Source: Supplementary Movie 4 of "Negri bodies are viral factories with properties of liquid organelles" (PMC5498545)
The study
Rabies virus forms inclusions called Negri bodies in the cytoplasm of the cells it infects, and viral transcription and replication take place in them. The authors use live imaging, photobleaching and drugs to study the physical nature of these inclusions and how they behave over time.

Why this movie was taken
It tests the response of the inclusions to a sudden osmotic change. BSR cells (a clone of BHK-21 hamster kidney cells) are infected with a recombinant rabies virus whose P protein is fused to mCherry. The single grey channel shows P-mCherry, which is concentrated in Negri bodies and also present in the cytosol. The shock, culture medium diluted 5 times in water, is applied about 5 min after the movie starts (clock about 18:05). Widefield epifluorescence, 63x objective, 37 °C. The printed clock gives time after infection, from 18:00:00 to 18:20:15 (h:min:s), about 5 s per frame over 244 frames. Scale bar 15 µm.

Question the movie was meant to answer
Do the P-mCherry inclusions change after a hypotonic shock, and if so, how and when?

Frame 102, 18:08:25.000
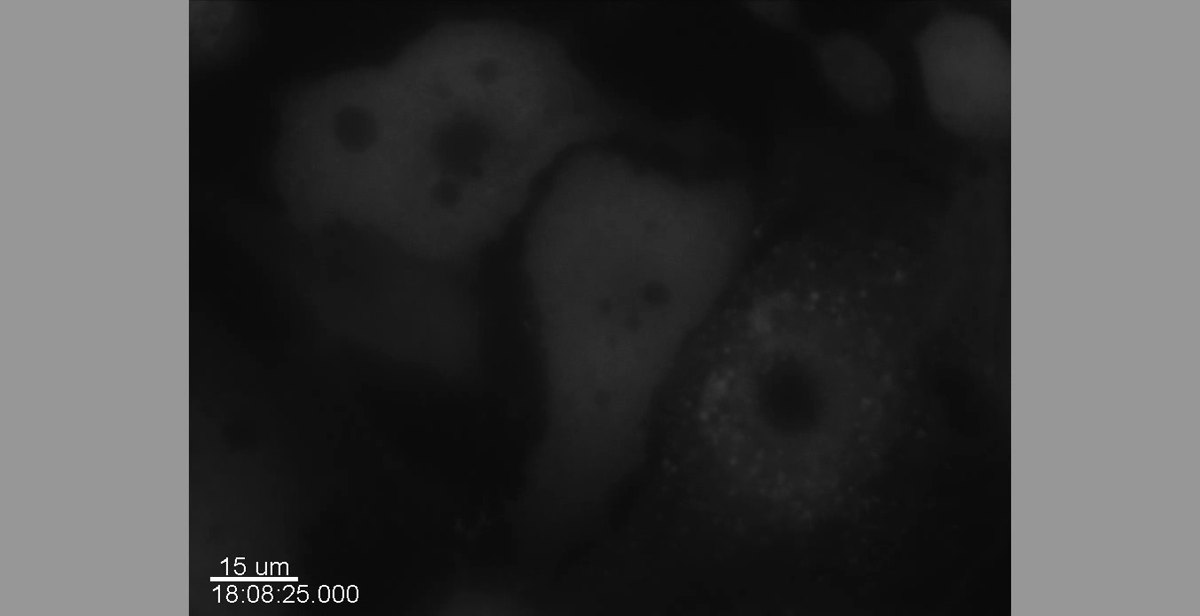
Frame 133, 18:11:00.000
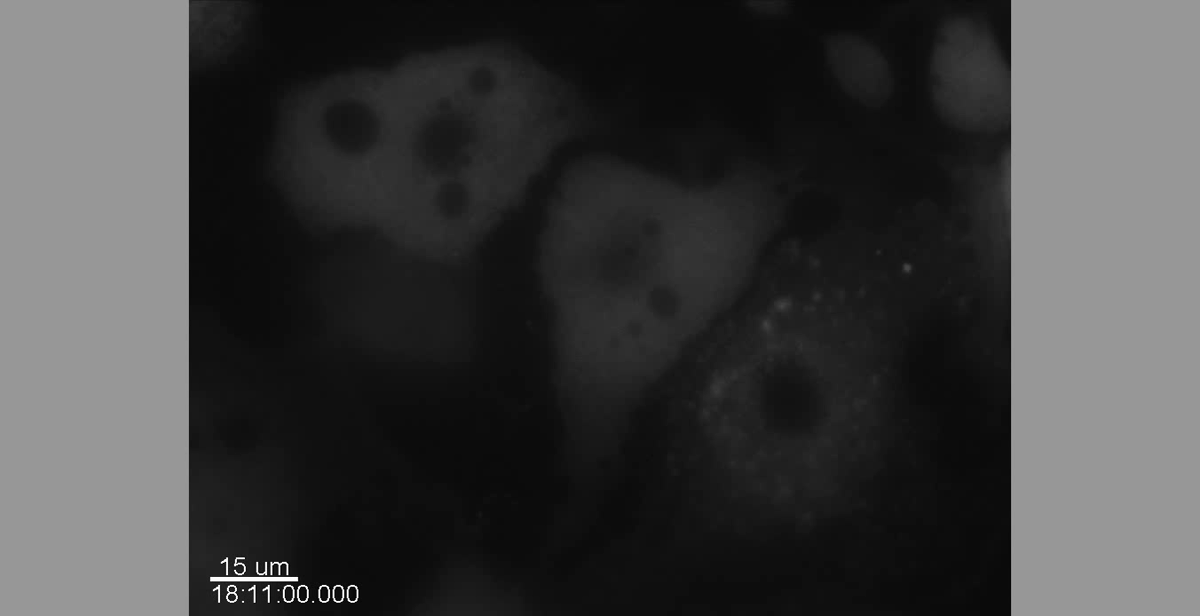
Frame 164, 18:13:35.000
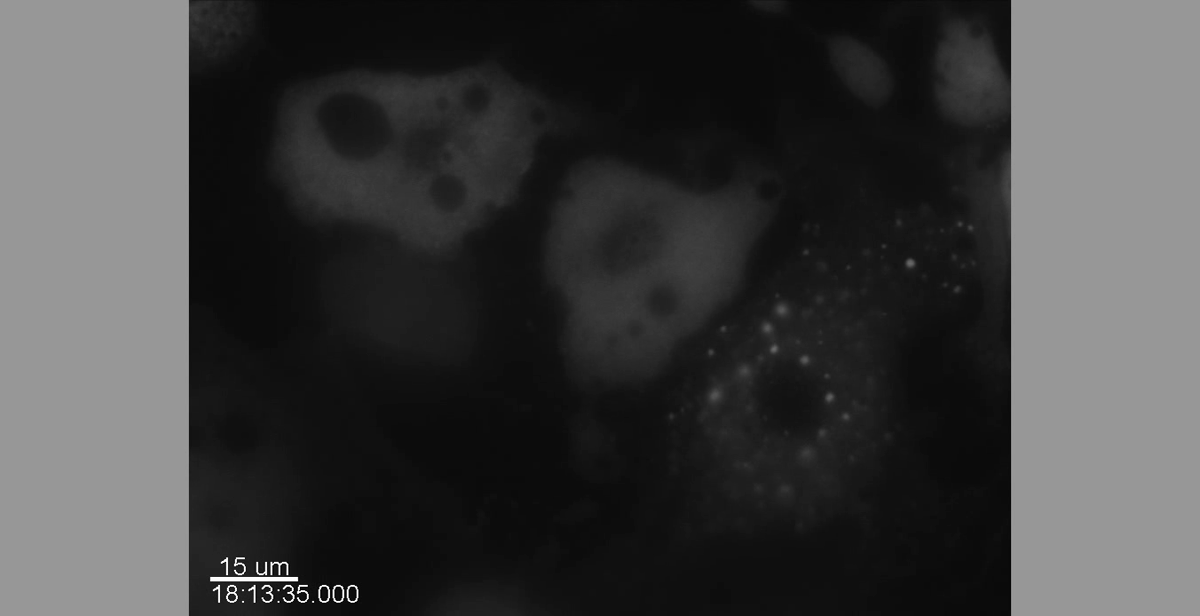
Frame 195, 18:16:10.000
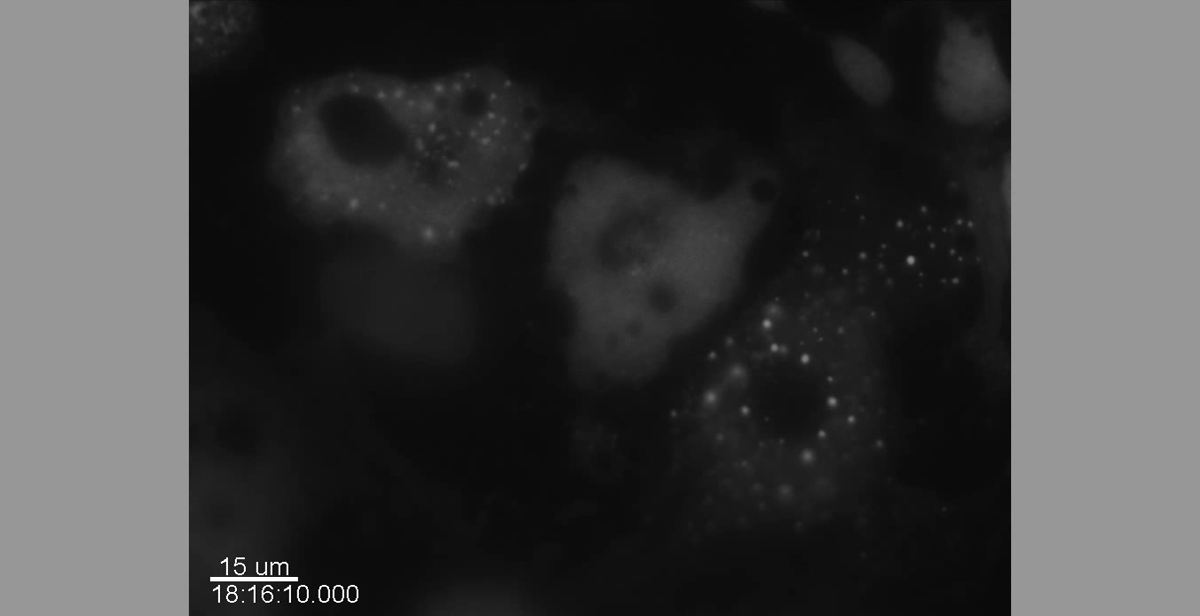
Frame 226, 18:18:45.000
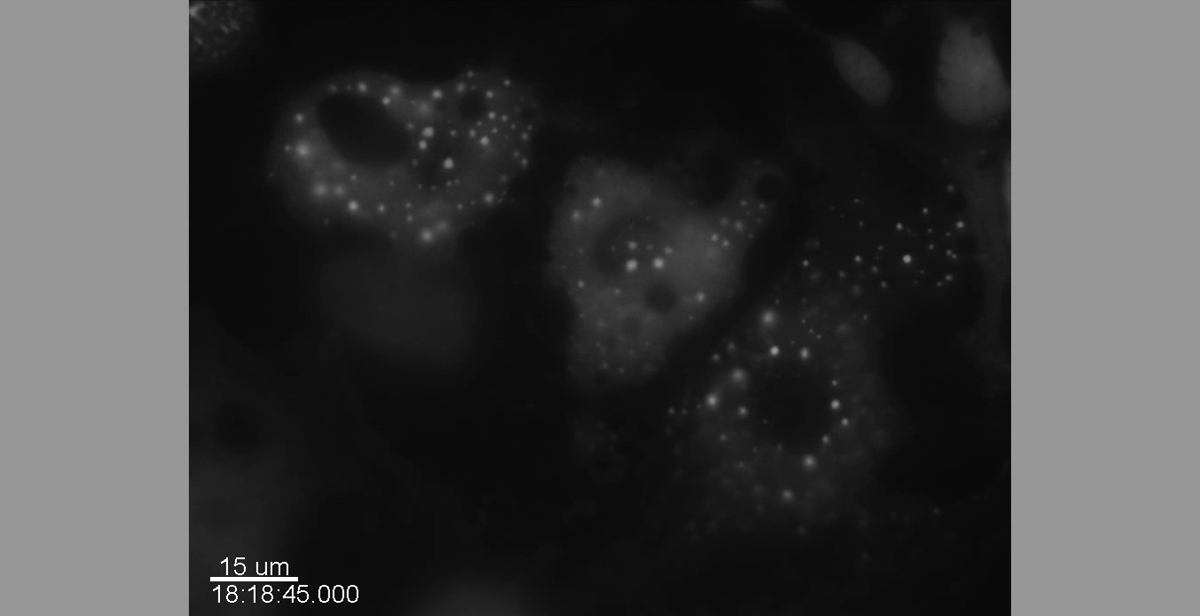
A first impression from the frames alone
P condenses first in the cell with the dimmer diffuse P, while brighter neighbours stay fully diffuse. Seen: by frame 164 the right-hand cell has many compact P bodies over a dim cytosol, while the upper and central cells have clearly brighter diffuse P and almost no bodies until about frames 179 and 185. Inference: if total P concentration alone set the threshold, the brighter cells should condense first. Crowding, ionic strength, N level, P phosphorylation or volume recovery may matter more. The main caveat is that the upper and central cells have drawn in and are probably thicker, so widefield brightness overstates their P concentration.

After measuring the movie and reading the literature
One cell's virus droplets survive, then regrow first
After sudden dilution of the medium, rabies-virus protein droplets melted completely in two brighter cells but only slowly and incompletely in one dimmer neighbour, which then rebuilt compact droplets about 3 to 5 minutes earlier; brightness in this kind of image cannot show whether that one cell really held less protein.

The tests that would name a cause (cell volume, N level, P per unit volume) cannot be run on a single widefield P channel. What follows is timing and brightness in one movie.

Rabies Negri bodies are liquid compartments, here followed through a fivefold dilution of the medium. The first reader noticed that the dimmest of three main cells rebuilt P bodies first, and inferred that P concentration alone does not set the threshold.

The order is real: strong bodies return at frame 140 in the right cell, 178 in the upper and 197 in the central, and stays so by two other measures. A lower, vacuole-contaminated threshold nearly closes the right-upper gap. Diffuse signal at onset is 17, 34 and 37. Over the whole field, five of seven regions re-formed bodies, running from dim to bright, which favours the reader's pattern. Two dim regions never did, one of them poorly focused.

But the cells were not in the same state. Upper and central lost all strong bodies; the right cell kept about 70 puncta, five or six of them strong. Its three large bodies faded 30 to 55 s later than the four elsewhere, and its nucleus changed shape later too. So one never fully dissolved cell is being compared with two that were.

Nor is brightness concentration. Widefield signal sums over height: the upper cell's total stays flat while its footprint shrinks 28% and its mean rises. Before the shock, bodies already coexisted with diffuse levels from 9 to 19. The right cell's diffuse signal hardly moved (15, 17, 16). Yet its areal P including bodies is also lower, so a true concentration difference is not excluded. The inference is therefore undecided.

I favour a slower, incomplete response in that cell, at about even odds. Its nuclear shadow ended as small as the upper cell's, which speaks against milder final swelling. Differing N:P ratios remain open: rabies condensates vary widely between infected cells and mixtures need no fixed threshold. Seeding by surviving puncta is also open: one test is weakly for it (32% against 15% at frame 110), another finds nothing at that frame.

The paper calls the disappearance complete, and Fig. 2d crops away most of the cell that was not. Spontaneous recovery in most cells after 7-15 min is known for MxA condensates. No other movie opened has a shock. Confocal stacks with N and volume reporters over many cells would decide.

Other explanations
1. Different N:P composition gives each cell its own P threshold: about 20%. For: PMC9767369 finds greater between-cell variation of dilute-phase P and N in infected cells; mixtures need not have a fixed threshold (PMC8289413); 5 re-formers run dim to bright. Against: no N channel; confounded with thickness; 2 dim regions never re-formed.
2. Surviving puncta, probably condensed RNPs, seed regrowth: about 20%. For: against shifted-pattern nulls, bodies at f156 lie within 6 px of puncta at f110 in 32% against 15% (fraction of shifts as high 0.048). Against: at f126 26% against 15% (0.124, not distinguishable), and back-tracking did not beat random starts at f110 (contrast >3: 22% against 23%) or at f84 (41% against 47%); it did weakly at f126 (30% against 18%). Coincidence at f133-140 (53%, 74%) includes bodies already growing. Mixed.
3. Detection bias from haze over bright thick cells: about 5%. Onset order holds for absolute DoG >6, but the gap nearly closes at the contaminated lower threshold.
4. Shock reached the right cell later: about 5%. Fits the 30-55 s lag and late nuclear change; does not itself explain earlier recovery.

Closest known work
Nearest: PMC9767369 (opened): rabies N/P condensates; dilute-phase P and N vary between cells, more in infected cells, with no correlation to the dense phase. Same: no single P level marks coexistence. Differs: fixed cells, confocal, no shock or timing.
PMC9655878 (opened): MxA condensates disassemble in 1-3 min in hypotonic medium and 'in most cells' reassemble after 7-15 min, preceded by vacuole-like dilations. Same time course and incomplete participation. Differs: another protein; no timing against brightness in passages read.
PMC4352761 (opened): Ddx4 droplets dissolve in hypotonic shock and reform on return to isotonic.
PMC8289413 (opened): theory of heterotypic condensates without fixed thresholds.
PMC5498545: source, opened.
Left as new: 1 of 3 main infected cells with incomplete, delayed dissolution and earliest regrowth, and a dim-to-bright order in 5 re-forming regions of one movie.

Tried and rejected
Rejected: my earlier statement that 'dim first' simply fails across the field; 5 of 5 re-formers follow it and 2 of 7 regions never re-form. Seeding: mixed across two tests, and an unmatched first control was set aside. Milder final swelling: not supported by nuclear shadow. Duplicated frames: none. Total P before shock: saturated. Central footprint: segmentation merged at f61 and f133, not used.

